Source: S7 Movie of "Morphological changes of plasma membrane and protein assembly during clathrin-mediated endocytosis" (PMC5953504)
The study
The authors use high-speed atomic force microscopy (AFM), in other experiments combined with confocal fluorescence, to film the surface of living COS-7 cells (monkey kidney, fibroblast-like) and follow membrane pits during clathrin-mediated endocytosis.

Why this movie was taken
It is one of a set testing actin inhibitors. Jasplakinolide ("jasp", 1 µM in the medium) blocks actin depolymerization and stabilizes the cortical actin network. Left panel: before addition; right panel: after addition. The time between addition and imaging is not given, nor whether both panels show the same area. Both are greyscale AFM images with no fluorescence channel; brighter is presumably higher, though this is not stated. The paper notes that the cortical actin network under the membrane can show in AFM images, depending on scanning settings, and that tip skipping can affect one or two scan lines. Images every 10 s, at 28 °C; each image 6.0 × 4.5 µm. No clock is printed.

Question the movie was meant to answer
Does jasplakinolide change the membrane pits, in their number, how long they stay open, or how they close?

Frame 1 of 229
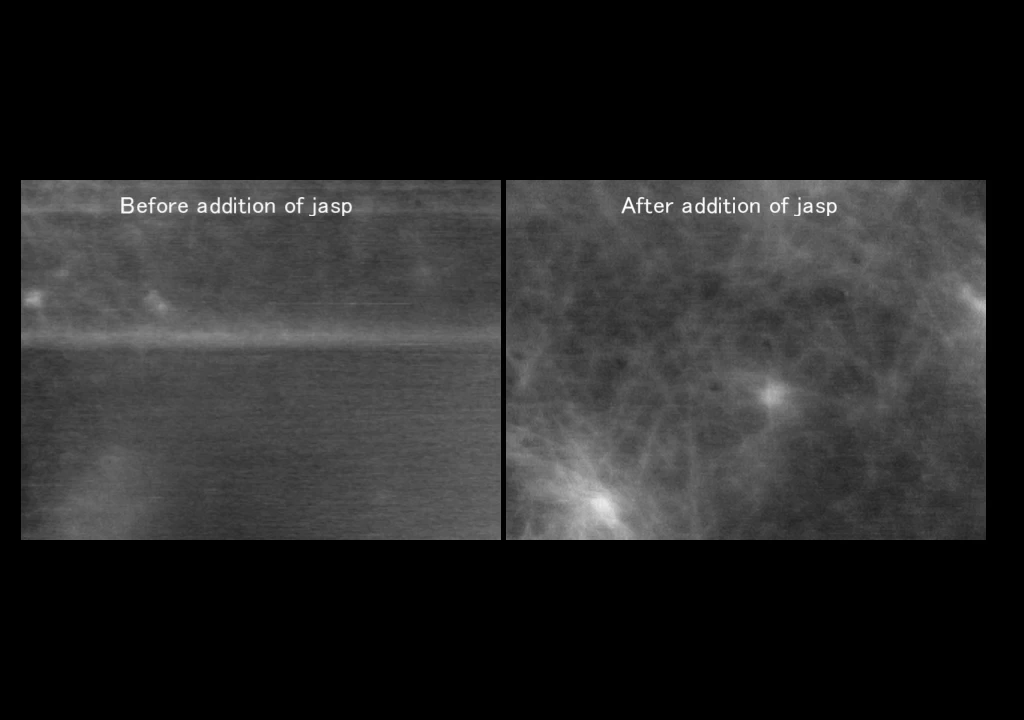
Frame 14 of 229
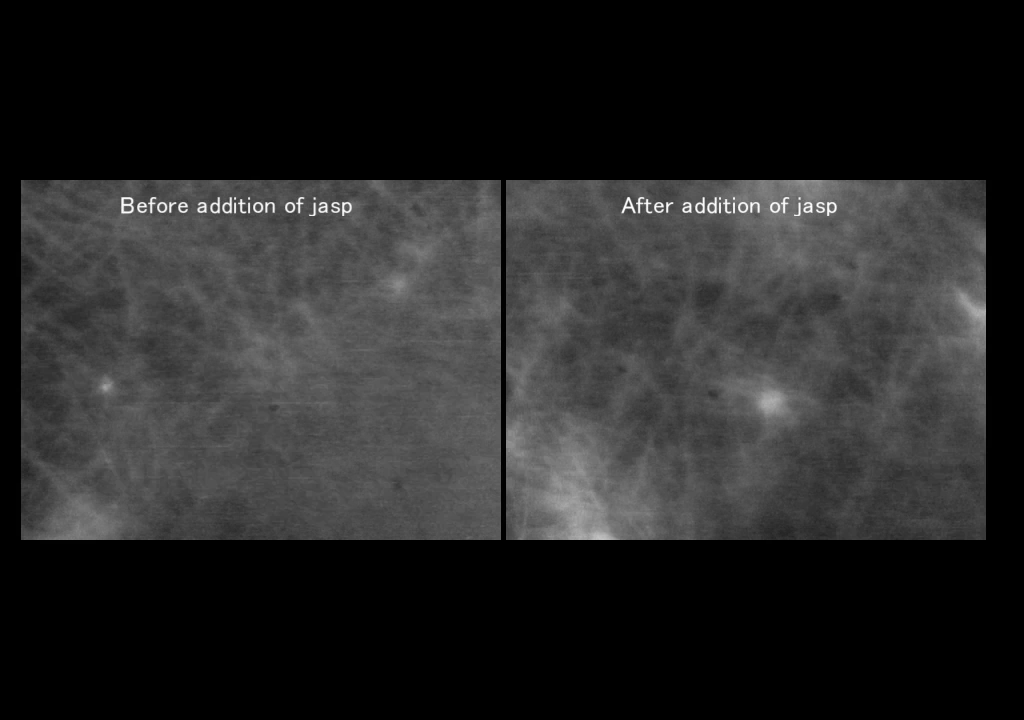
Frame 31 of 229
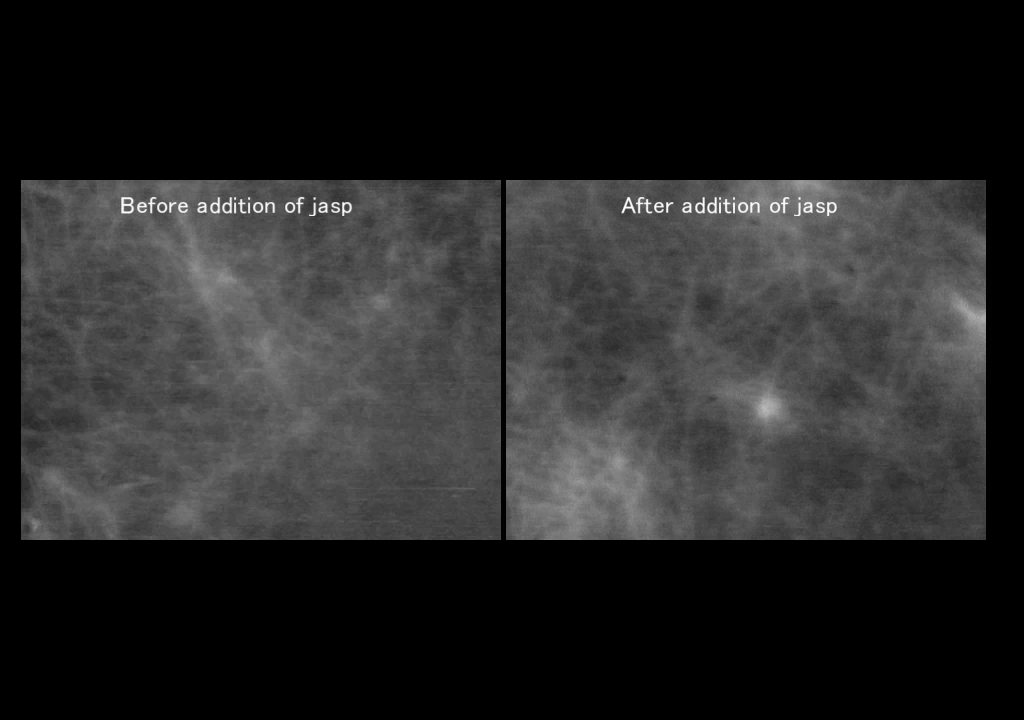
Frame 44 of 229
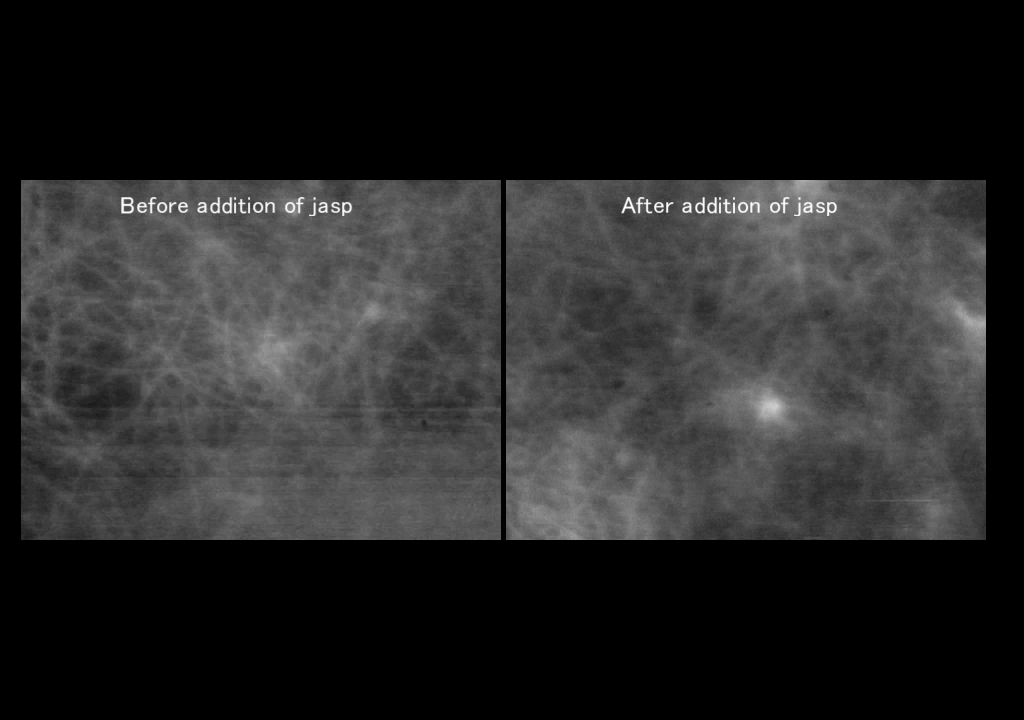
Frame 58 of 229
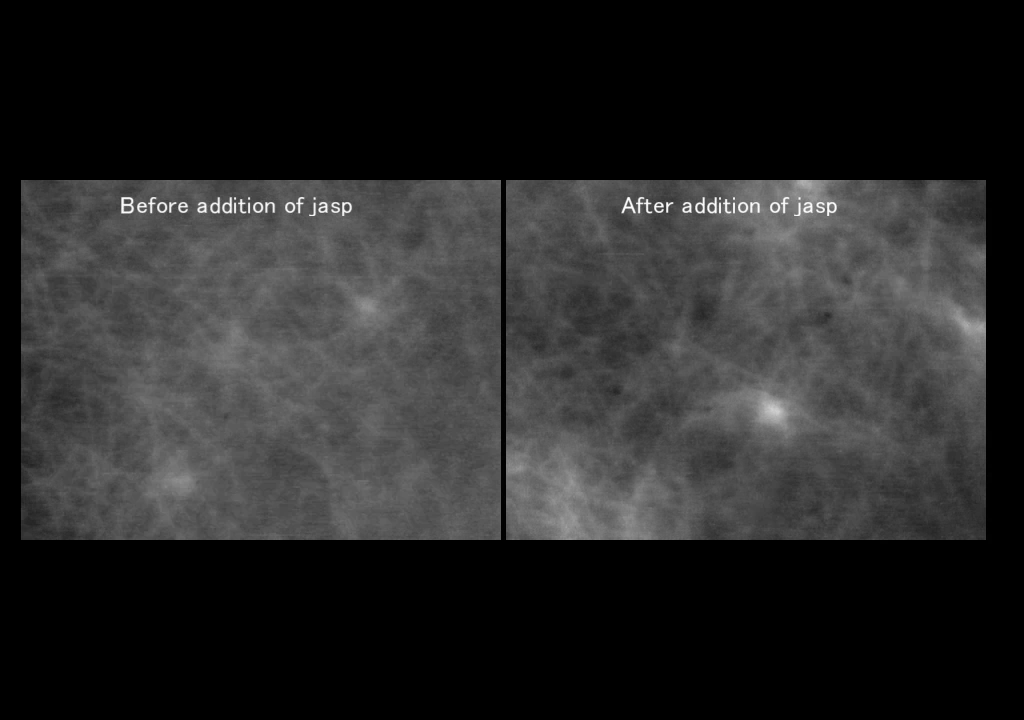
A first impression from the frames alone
About five pit-sized openings persist under jasplakinolide while other sites in the same cell still cycle. Seen: narrow dark openings left of the focus and at upper right are followed from the first to the last image. Three others last for long stretches, and the one beside the focus fades and returns. Untreated openings followed here last about 20-150 s. Other treated openings still vanish within tens of seconds, so the lifetimes look split into two groups rather than uniformly lengthened. Established: branched actin helps pits close. Inference: some sites may be stalled when actin cannot turn over, or these may be stable gaps in the mesh. Raised flanks appear at some of them without covering them, as at upper right near 1,420 s and left of the focus near 1,810 s.

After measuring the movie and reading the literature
Long-lived surface dents under an actin-freezing drug
In one field of one cell treated with an actin-stabilizing drug, four of five named surface dents stayed open for about 30-38 minutes and the fifth faded and returned, while other dents closed within about two minutes; the paper already plots this mix of short and very long lifetimes, and without a clathrin label this movie cannot say what the long-lived dents are.

What the claim needs most, a clathrin label on these holes, a washout, and the same area before the drug, cannot be tested in this movie. What can be tested is whether the holes persist and what they resemble.

They persist. Four of the five named openings are followed for about 30-38 minutes, the upper-right one in 228 of 229 images; the fifth, beside the focus, is weak or absent for about 58 images and returns. In the same field, all four short-lived pits viewed as filmstrips disappeared, one under a bright cap. Strong tracks longer than 36 images number 7 of 31 in the treated panel, 1 of 86 in the untreated panel, and none in the four panels of S5 and S6. The first reader's untreated range was wrong: one narrower dent there spans 640 s. The supposed raised flanks are single-image specks.

The clearest measurement is that the treated surface has almost stopped remodelling. Its texture correlation is 0.83 at 50 s and 0.69 at 400 s, against 0.41 and 0.26 in the untreated field, and all five openings move with their surroundings. With one field each, attributing this to the drug rests on established knowledge of jasplakinolide and not on this movie.

Identity stays open, and the measurements pull in different directions. Using S4, where clathrin and caveolin are labelled, as a ruler, 15 of 38 time windows are clathrin-like in width, 8 are caveolin-like (5 of them from the opening beside the focus), and 15 lie between. Depth is in or at the edge of the clathrin range in all 38 and in the caveolin range in none, although grey scales may differ between movies. Against ordinary mesh gaps, the named openings supply 8 of the 9 strongest of 55 long tracks. Against stalled pits, the best candidate, left of the focus, becomes elongated and two-lobed. I therefore put depressions held in a frozen surface at about 40%, at least one stalled clathrin pit at about 40%, and mainly caveolae at about 12%.

The main point is already in the source paper. Fig 6A plots treated lifetimes with a peak near 40-60 s and a group above 360 s; the text reports prolonged lifetime; S9 Fig shows one treated pit closing and one staying open; caveolae are said to stay open over 400 s. A related split between pits and actin-dependent plaques is in PMC2731173. What is left is small: the duration, and the travel with the frozen surface, of a handful of unlabelled dents in one field.

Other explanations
(1) At least one is a clathrin pit stalled because actin cannot turn over, about 40%. For: in the S4 ruler (12 clathrin and 9 caveolin tracks) 15 of 38 time windows have clathrin-like width (99-140 nm), 7 of 8 for B, which widens 93 to 127 nm; depth (19-33 grey levels) is in or at the edge of the clathrin range (17-32) in all 38. Against: B ends elongated and two-lobed, no clathrin channel, and nearby pits still close. (2) Mainly caveolae, about 12%. For: the paper states caveolae stay open over 400 s and move little; 8 of 38 windows have caveolin-like width (59-84 nm): E 5 of 6, A 2 of 9, D 1 of 7. Against: 0 of 38 windows have caveolin-like depth (10.4-12.7), B and C have 0 of 16 at caveolin-like width, and a frozen surface lowers any mobility. The remaining 15 of 38 windows fall between the classes. Depth across movies is weak evidence because display scaling may differ. (3) Repeated opening at one site, under 5% for A-D, possible for E. (4) Scan, tip or splice artefact, under 3%: no repeated frames; features move with the cell and differ in history.

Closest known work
PMC5953504 (source, opened): same movie; plots the lifetime peak and the >360 s group. Left as new: only that 4 named openings last about 30-38 min and travel with a frozen surface. PMC2731173 (opened, matched passages): short-lived coated pits beside longer-lived plaques in one cell; plaques freeze without budding under latrunculin A. Same: two classes with different actin dependence; differs: adherent surface, fluorescence, opposite drug, extended low-curvature coats. Abstracts only, not opened: PMC5511353 (actin-controlled flat lattices), PMC4161027 (epsin loss stalls actin-dependent invagination), PMC10393992 (CIP4 and asymmetric closing by high-speed AFM).

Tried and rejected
A wider spot filter locked onto ordinary mesh gaps and split tracks. A first cross-movie run used wrong rows and counted the image border; redone. S4 repeats each image about 7.5 times, which inflated lifetimes; duplicates were removed, but 42 images were kept where about 34 are expected, so S4 spans are still slightly long. A check produced no output. Width alone fails to classify: transients in the two main panels are 78-122 nm (10th-90th percentile), overlapping the persistent ones. My earlier lean towards a caveolar mixture was lowered because 0 of 38 windows match caveolin depth, and my mesh-gap reading was lowered because these are the strongest tracks. One treated field cannot establish two lifetime groups statistically.

